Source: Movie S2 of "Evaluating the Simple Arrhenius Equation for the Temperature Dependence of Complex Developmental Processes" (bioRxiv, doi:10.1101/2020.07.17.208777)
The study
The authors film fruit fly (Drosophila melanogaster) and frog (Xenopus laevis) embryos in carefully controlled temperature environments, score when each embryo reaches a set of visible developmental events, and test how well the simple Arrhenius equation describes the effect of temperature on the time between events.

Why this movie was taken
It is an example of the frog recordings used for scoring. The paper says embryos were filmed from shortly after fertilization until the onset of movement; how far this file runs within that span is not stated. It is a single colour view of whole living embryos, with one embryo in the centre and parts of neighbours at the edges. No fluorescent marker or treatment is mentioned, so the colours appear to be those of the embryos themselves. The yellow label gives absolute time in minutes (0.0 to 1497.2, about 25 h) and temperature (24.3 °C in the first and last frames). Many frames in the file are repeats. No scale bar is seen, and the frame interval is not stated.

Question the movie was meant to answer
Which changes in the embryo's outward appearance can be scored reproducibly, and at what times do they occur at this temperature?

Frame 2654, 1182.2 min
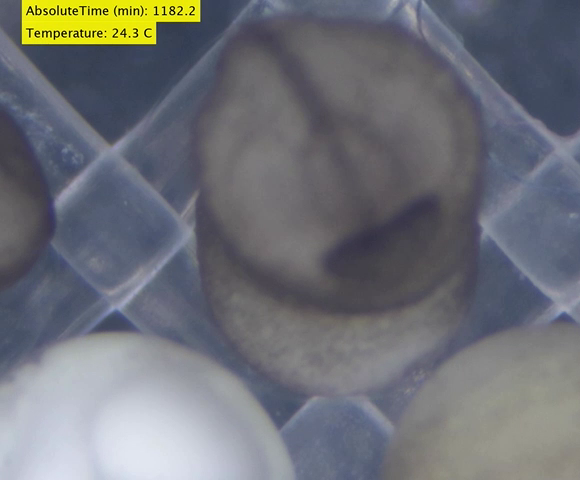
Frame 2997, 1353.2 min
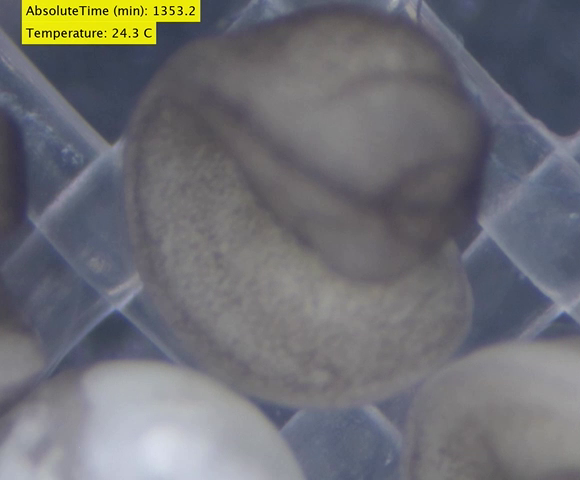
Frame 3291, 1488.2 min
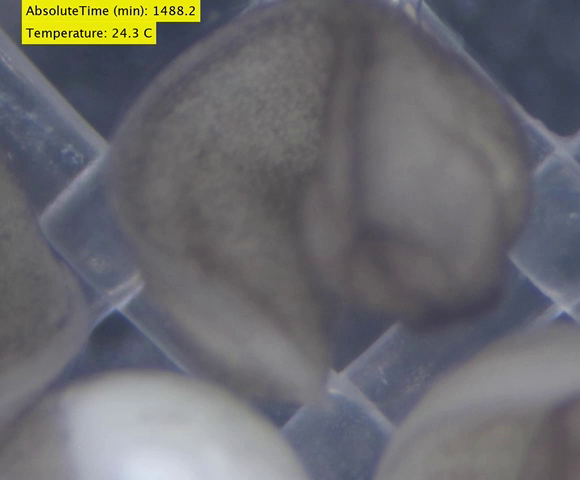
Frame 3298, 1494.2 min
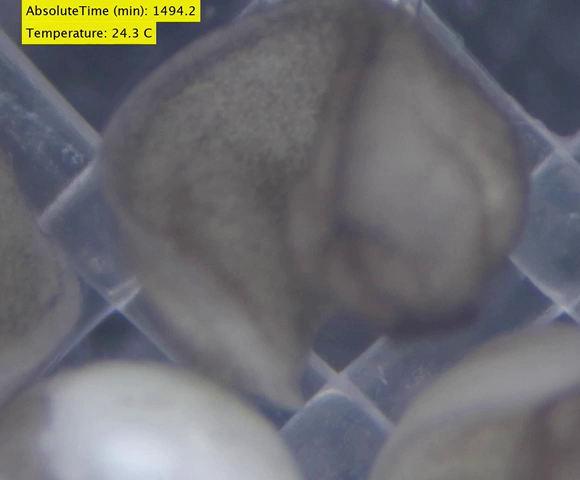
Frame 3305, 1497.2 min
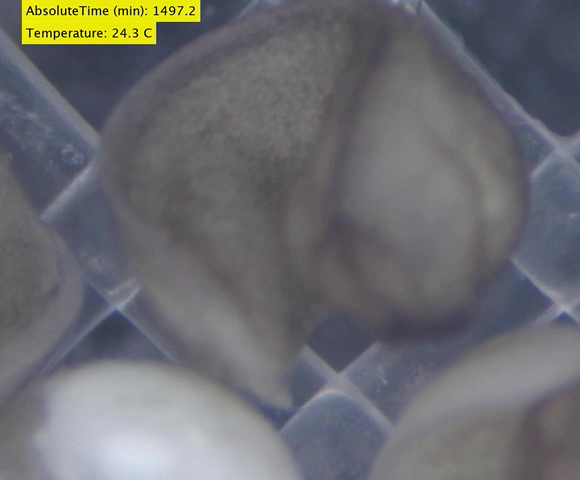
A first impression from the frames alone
The embryo's apparent in-plane turn reverses direction. Seen: between 1131 and 1272 min the seam tilts away from near vertical and the cement gland travels from the lower part of the head to its side. From about 1353 min the seam swings back through vertical by the end and the dark gland region returns to the lower part of the head. The notes describe a pause and renewed turning but not a reversal. Established: epidermal cilia beat in a polarized direction at tailbud stages. Inference: one steady ciliary torque would not readily reverse, so the first turn may come from elongation against the envelope or a shift of weight, and the second from cilia or muscle. Changing contact with the mesh or three-dimensional rolling could also reverse the projection.

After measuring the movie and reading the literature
Frog embryo turns one way, then back
One tailbud-stage frog embryo slowly turns counterclockwise on screen as it stops being a ball, pauses, then turns clockwise back to about its starting angle or beyond; the reversal is real in this single embryo, but what drives it cannot be read from this film.

What is untested comes first: with one embryo, no 3D view and no cilia- or muscle-blocked control, the cause of this movement cannot be decided, and nothing here extends to frog embryos in general.

The observation itself holds. Until about 1131 min the embryo is a ball with its head towards the camera and hardly rotates. Near 1143 min it loses its round outline and rolls counterclockwise. The dorsal seam swings from about 14 to about 67 deg from vertical by hand reading, and the cement gland is carried to the right edge. Rotation pauses from about 1272 to 1300 min, then reverses. In 36 of 36 analysis discs the first turn is counterclockwise, and rotation is clockwise both before and after the marked twitch; the median turning point is 1311 min. Whether the embryo passes its starting angle is less sure: 27 of 36 discs say so. The flow method recovers imposed rotations to 0.02 deg and the mesh does not move.

Most of the body takes part. Head and trunk patches turn the same way in 7 of 8 windows. Against this, they have opposite signs in 1143-1170 min, the trunk mostly turns less, and it barely moves before 1335 min, so bending contributes. The sphere model leaves much of the early flow unexplained. It puts the two rotation axes 104-142 deg apart in the embryo's own frame, which argues against one continuous tilted turn but is not a reconstruction.

Muscle is a poor candidate for starting the reversal, since 12-22 deg of clockwise turning precedes the twitch marked at 1375 min, but most of it follows, with jumps at 1377 and 1494 min. The gap to a neighbour closes as the reversal begins, so contact is a live confound, though its surface motion has the wrong sense for gearing. Cilia are plausible: anesthetized X. tropicalis tailbuds glide by ciliary beat. The argument that steady ciliary torque would not reverse is weak (inference), because a symmetric beat gives no net roll or yaw and the turn would depend on changing shape and contact.

The paper's Figs 1-3 and S1-S3 do not show turning; its discarded scores De-Sphericalization and First Muscle Twitch cover the period. Slow movement of ciliated Xenopus embryos is known. What is left is a measured reversal in one crowded embryo, of low interest.

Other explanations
1) Contact with the neighbour or mesh is the sole cause: about 15%. For: by eye, the gap to the lower-right neighbour closes between 1308 and 1344 min, the time of the reversal. Against: the neighbour's surface moves right in 1335-1371 min, the wrong sense for simple gearing; pushing is not excluded.
2) Bending or growth without whole-body turning: about 10%. For: unequal head and trunk angles, opposite signs in 1143-1170 min, and a head-first start of the reversal. Against: the trunk turns the same way in later windows.
3) Muscle starts the second turn: about 8%. For: 'Muscular twitching' is marked at 1375.2 min, with 4.1 deg jumps at 1377 and 1494 min, and most clockwise rotation (median +48 deg) follows the twitch. Against: +12 to +22 deg of clockwise turning precedes it in 36 of 36 discs; the top three steps carry only 23% of rotation in 1377-1488 min. Unmarked earlier twitches are possible.
4) One continuous turn about a tilted axis: about 5%. Against: phase vectors are 130-152 deg apart in the lab and 104-142 deg in the body frame. The sphere model is crude for a C-shaped body, so this is not a 3D reconstruction.
5) Drift, splice or repeated frames: under 1%.
6) Reversed ciliary beat: about 1%; not testable here.

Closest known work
Nearest opened: PMC9988884 (passages read). Anesthetized tailbud X. tropicalis glide slowly forward by polarized head-to-tail ciliary beating; gliding varies between individuals and falls on knockdowns that impair cilia. Same: slow movement of ciliated tailbud embryos without muscle. Differs: other species, translation on agarose, cilia tested. Left as new: only the description of a turn that reverses, in 1 X. laevis embryo.
PMC7616087 (not opened; abstract opening): multiciliated cells of X. laevis embryos drive surface flow. PMC8233316 (keyword search only) and PMC5364628: nothing on embryo turning returned. Searches in checks gave no paper describing this reversal; older amphibian ciliary literature is outside the searchable set, so absence is weak evidence.

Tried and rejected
Drift and repeated frames: rejected. Disc choice: changes size and overshoot, not sign, in 36 of 36 discs. In the earlier version I said the embryo turned past its start; only 27 of 36 discs support that, so it is narrowed. I also gave 1302-1317 min as the turning time for every disc; with 36 discs the range is 1257-1320 min. My idea that roll then yaw about perpendicular body axes makes this no true reversal is only partly supported (104-142 deg apart). Neighbours show only edges. The gland track fails after 1323 min.

